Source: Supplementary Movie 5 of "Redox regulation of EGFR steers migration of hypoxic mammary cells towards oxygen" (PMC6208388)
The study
The authors place a small cluster of cultured human epithelial cells under a glass coverslip, so that the cells' own respiration can use up the oxygen in the thin layer of medium, and follow how the cells move. Here the cells are MCF10A, an immortalised mammary epithelial line.

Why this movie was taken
It compares wild-type (wt) cells with rho0 cells, which were depleted of mitochondrial DNA and do not respire. Nuclei are labelled: wt with H2B-GFP (green), rho0 with H2B-mCherry (red). Three panels, left to right: wt alone, rho0 alone, and wt + rho0 mixed (1:1 in the matching figure). All are under confinement. Each panel appears to show the margin of a cluster, with the cluster at the left and cell-free space at the right. Nuclear positions appear to build up over time as trails; yellow is green and red overlapping. Printed clock from 0 h to 47 h; imaging was every 30 min, but the file has only about 20 frames. Scale bar 500 µm.

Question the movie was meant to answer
How do wt and rho0 cells move under confinement, alone and when mixed?

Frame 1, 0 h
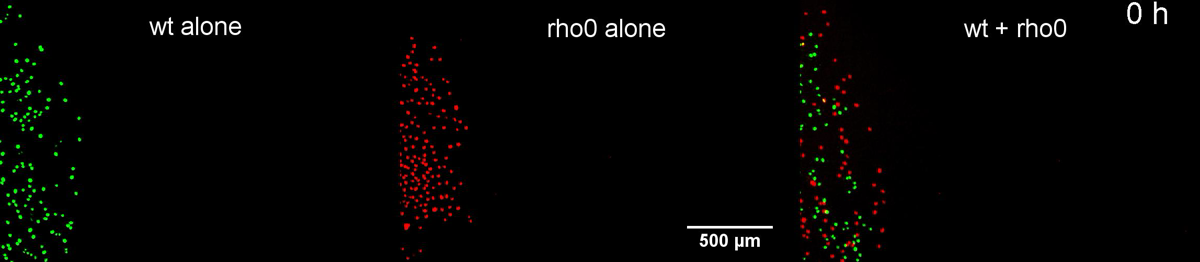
These are mammary epithelial cells trapped in a thin layer of medium, where their own metabolism can reshape the environment they move in. Wild-type MCF10A cells respire: electron transport in their mitochondria consumes oxygen faster than it can diffuse in from the coverslip edge, so oxygen should become lowest within the cluster and rise outward. Rho0 cells lack mitochondrial DNA, which encodes essential respiratory-chain subunits, so they live on glycolysis and should barely draw oxygen down. Comparing them tests whether respiration is needed to set up the cue, to respond to it, or both. The mixture is the key test, because rho0 cells there share medium depleted by wild-type neighbours.

At 0 h all three populations are still at their starting margins, with H2B marking single, separate nuclei, no trails yet and almost empty space beyond. Rho0 cells alone are packed more densely than wild-type cells alone, so crowding could also influence spreading. In the mixture the two types are interspersed, but in the close-up rho0 nuclei already occupy most of the outermost positions, a head start to remember when comparing fronts. Nuclei report position only; oxygen is not measured here, and any gradient is probably still forming.

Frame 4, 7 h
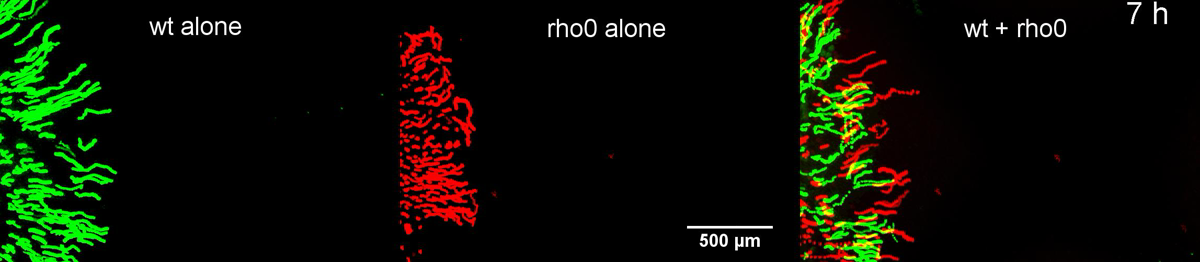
Wild-type cells are now migrating out of the cluster together, while rho0 cells alone are mostly held at their margin. Wild-type nuclei leave fairly straight, roughly parallel outward trails, in rows behind the edge as well as at it, and the front has gained about 200 µm. Rho0 cells alone do move: those in the crowded zone drift outward, but edge cells turn along the margin and the front gains only about 50 µm, almost none after 5 h. Crowding and free space may drive that modest spread.

Among wild-type neighbours, leading rho0 cells persist outward and advance up to a few hundred micrometres, with one pulling well ahead. Respiration therefore seems unnecessary for the movement itself; wild-type cells probably supply the cue by drawing oxygen down. Pushing, secreted factors or lower rho0 density could also contribute, though wild-type cells are not towing the leaders from ahead. The rho0 head start explains their position, but not their longer trails.

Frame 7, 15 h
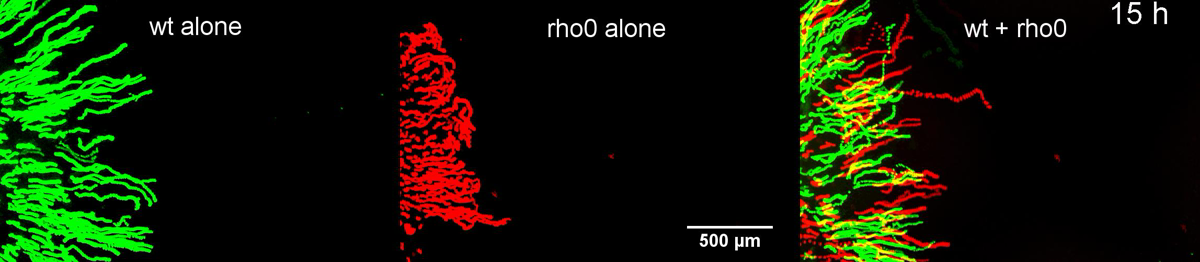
Wild-type cells keep migrating outward at a nearly steady pace, their front gaining another 200-250 µm (about 30 µm/h) with rows behind still following. Sustained directed movement suits a self-generated oxygen gradient that advances with the cells consuming it, though oxygen is not measured. By 15 h some leaders curve along the margin, so guidance at the edge is not perfect.

Rho0 cells alone remain held along most of their margin, where some edge cells retrace the same ground. Only a few stream out from one corner, gaining about 200 µm, mostly before 12 h. The earlier near-halt was therefore not absolute: rho0 cells can leave without wild-type neighbours, but rarely here.

In the mixture, many rho0 leaders match the wild-type pace, and wild-type cells advance too. The lone rho0 leader covers over 400 µm before veering, hundreds of micrometres ahead of its nearest labelled neighbours. Direct pushing cannot easily explain that run; a diffusible influence remains plausible, as does individual motility.

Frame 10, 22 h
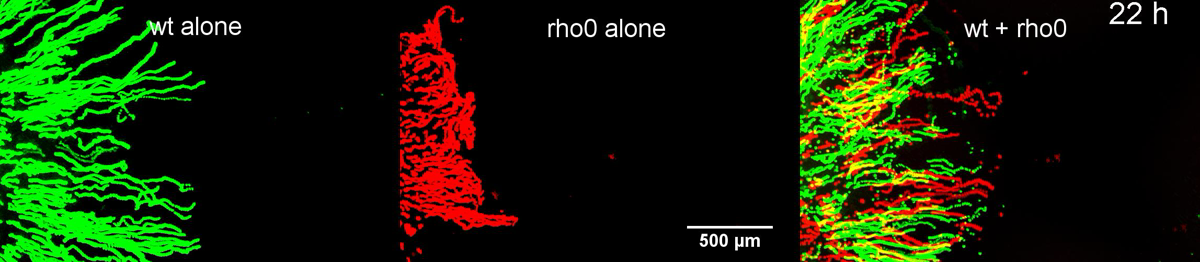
Wild-type cells alone keep migrating outward without slowing, probably because their respiration carries the oxygen gradient forward with them. Their front gains another 250-300 µm over 7 h, slightly faster than before, and trails still lengthen behind it.

Rho0 cells alone remain held back. The corner stream gains only about 50 µm and nearly stops after 20 h, while one cell leaves the opposite end and curls round. They can still move, so what they lack is probably lasting outward guidance, though slower motility is possible.

In the mixture, rho0 leaders keep pace with wild-type cells alone, and wild-type nuclei travel close behind or among them. The isolated dots appearing by 20 h reflect a field shift, since they repeat the pattern of the leading nuclei at one common offset; they are not new pioneers. The lone rho0 leader loops by 17 h, heads back more than 100 µm toward the cluster by 20 h, then runs out again to about its former limit by 22 h. It gains no new ground, and the front nearly catches it. Perhaps it outran the usable gradient and re-entered it, but random turning would look similar, so its solo run is weak evidence for a diffusible cue.

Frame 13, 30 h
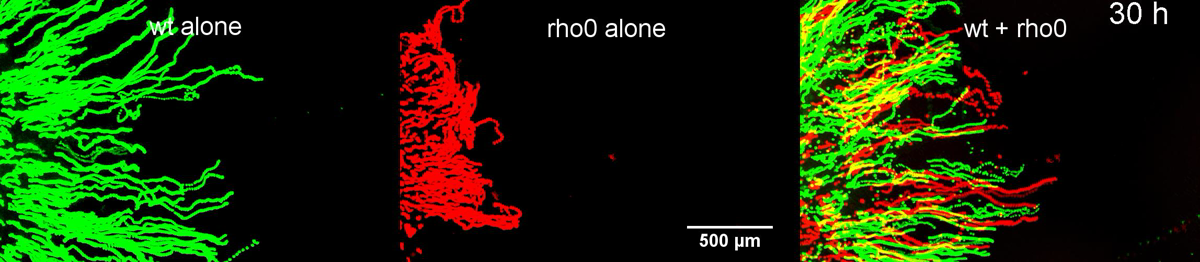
Wild-type cells alone still migrate outward, consistent with respiration renewing a gradient as they advance. The foremost cell gains over 300 µm in 8 h, but other leaders gain only about 150-250 µm and one turns back, so persistence varies even here.

Rho0 cells alone start journeys but do not sustain them. One cell breaks from the middle of the margin after 25 h, runs about 150 µm and hooks round by 30 h, while corner leaders curl back. They look motile but poorly guided.

In the mixture, several rho0 cells run outward for 300-370 µm, as fast as wild-type leaders alone, with wild-type cells winding alongside. The foremost is nearly 200 µm from any tracked wild-type nucleus, so continuous contact seems unnecessary. This coordinated advance supports a shared cue that rho0 cells can read without respiring, probably oxygen, though secreted factors remain possible. The former lone leader curves along the margin and nearly 200 µm back by 27 h, then starts outward again by 30 h, but other leaders have overtaken it. Such wandering fits weak guidance beyond the main front, or random turning.

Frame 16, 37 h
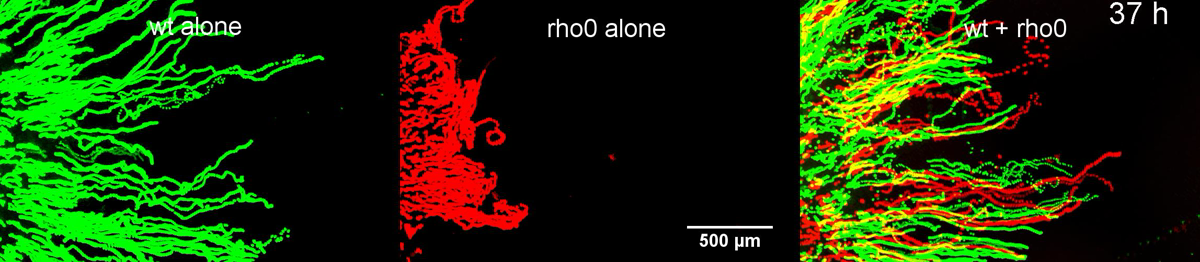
Wild-type cells alone keep migrating outward without slowing, as expected if respiration keeps renewing the gradient. The foremost gains about 350 µm in 7 h and others about 200 µm; a cell that had turned back heads out again, while another stalls and winds near the margin after 32 h.

Rho0 cells alone still lack lasting outward guidance. The corner group gains under 50 µm and stops by 32 h, the escaped cell closes its loop, and another slips out obliquely, largely along the margin.

In the mixture, the foremost rho0 cell gains about 360 µm, matching the best wild-type cell alone. Its rho0 companion diverges after 32 h and later bends along the margin. The leader ends nearly 300 µm from any tracked wild-type nucleus, which makes towing unlikely and favours a diffusible cue. Some wild-type cells loop too, so turning is not unique to rho0.

The former lone rho0 leader apparently ran outward again for roughly 400 µm, then circled. Its earlier reversal was therefore not permanent; guidance far ahead is probably weak or intermittent.

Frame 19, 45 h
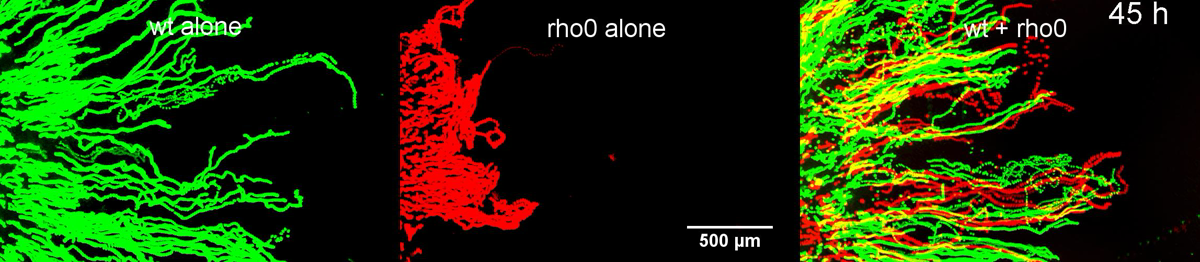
Outward guidance now looks less secure at the furthest fronts. The foremost wild-type cell alone still moves, but it bends along the margin, gaining about 190 µm outward, almost none after 42 h. A second wild-type cell following its path begins to bend the same way, nearly 300 µm behind. A matching bend suggests a shared local cue, or guidance left along the leader's path, more than independent random turning. Sparse pioneers may consume too little oxygen to keep a steep outward gradient. Other wild-type leaders gain 150-200 µm, mostly early.

Rho0 cells alone remain largely held back, the corner group gaining only about 60 µm. The cell that slipped out obliquely, however, now runs nearly 400 µm along a curved path in 8 h, about 340 µm of it outward, further than most wild-type leaders. General slowness therefore cannot explain their poor spread, and rare persistent runs do not require wild-type neighbours.

In the mixture, the foremost rho0 cell stops by 40 h and seems to retrace its track. Its former companion takes the lead, while wild-type cells close to within about 50 µm of the front by 42 h. Elsewhere, rho0 and wild-type cells still advance side by side by about 200 µm. The former lone leader apparently drifts along the margin to join them, consistent with a shared cue but not proof of one.

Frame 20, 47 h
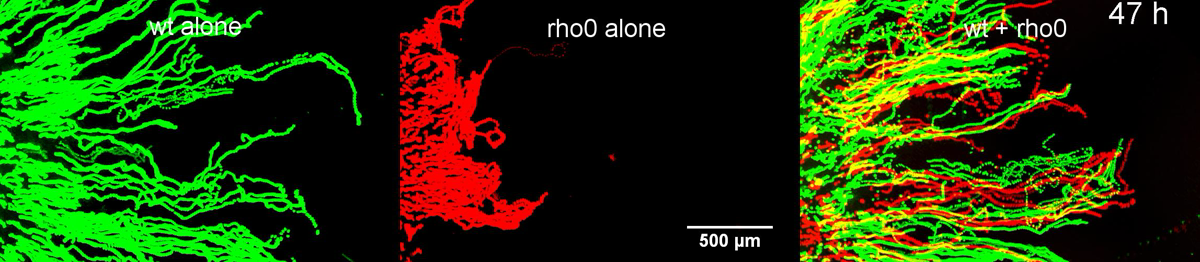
Leading cells keep moving, but much of their motion now runs along the margin. The foremost wild-type cell alone covers about 100 µm with almost no outward gain, its follower continues round the same bend, and another leader gains about 90 µm while veering sideways. Rho0 cells alone remain held back: the corner group gains about 50 µm obliquely, and the fast runner curls into a small loop, so its persistence did not last.

In the mixture, several rho0 cells advance 90-150 µm, but the overall front gains only about 40 µm. At the far end of the longest stream, several wild-type cells and at least one rho0 cell sweep the same way along the margin, the leaders by about 170 µm. A neighbouring wild-type and rho0 pair also turns together. Cells of both types turning as a group probably follow a shared cue or each other.

Over 47 h, the foremost rho0 and wild-type cells in the mixture each gain about 1.5 mm, whereas rho0 cells alone rarely leave. Respiration thus seems dispensable for directed movement but important for creating the cue, most plausibly an oxygen gradient. Without oxygen measurements here, secreted factors, contact among followers and differences in rho0 density remain possible contributors.

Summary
Confined mammary epithelial cells probably make their own guidance cue: respiration depletes oxygen inside the cluster, and cells move toward the better-supplied outside. Later work with these cells describes the gradient being carried outward as cells migrate and keep respiring (PMC9667613). Wild-type cells alone left in roughly parallel paths by 7 h, with rows behind the edge following. Their foremost front had gained about 440 µm by 15 h, just over 1 mm by 30 h and 1.4 mm by 37 h. Rho0 cells alone moved, but along most of the margin they turned or retraced their paths. A corner group crept out about 400 µm over 47 h, and one cell ran nearly 400 µm between 37 and 45 h before curling. Among wild-type cells, rho0 cells went outward together with them, and their foremost front gained about 1 mm by 30 h and 1.4 mm by 37 h. After about 40 h, the furthest leaders in both spreading populations increasingly turned along the margin. Responding to the cue therefore seems not to need respiration, whereas creating it probably does.

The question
Partly answered. The behaviour is clear: wild-type cells alone spread far and directionally, rho0 cells alone mostly do not, and mixed rho0 cells spread almost as far as wild-type cells. The 15 h and 30 h frames show this best, and 37 h shows the mixed front nearly matching wild-type cells alone. The mixture indicates that rho0 cells can migrate persistently, so they mainly lack something wild-type neighbours provide. The movie does not identify it: another movie of this study shows oxygen falling over a central disc within 17 min, but oxygen is not measured here, secreted factors and contact remain possible, and rho0 cells alone began more crowded. It shows one margin per condition, and the late rho0 runner is an exception.

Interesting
First, rho0 cells often lead the mixture (15, 30 and 37 h), but they also started outermost. Their foremost cell led the foremost wild-type cell by about 75 µm at 0 h, about 130 µm at 37 h and about 80 µm at 47 h, and both gained about 1.5 mm. The head start could therefore account for most of the final lead, without a stronger response. Randomised starting positions and single-cell tracking in an imposed oxygen gradient would test it.

Second, outgoing cells form streams separated by little-used ground (30 to 47 h), in wild-type cells alone and in the mixture. Followers may use contacts or matrix left by leaders, or share a locally shaped gradient. The streams are clear; the mechanism is a guess. Membrane and matrix labelling, and E-cadherin depletion, could separate these options.

Third, the foremost wild-type cell turns along the margin after about 40 h and a follower takes the same bend; at 47 h several mixed leaders of both types also sweep together along the margin. Shared turns make independent random turning less likely. Sparse pioneers may flatten their gradient, reach oxygen levels at which it no longer guides them, or steer one another; the chamber's edge could also matter. My confidence is moderate that the turns are shared and low about why. Oxygen-sensing films and different coverslip sizes would test this.

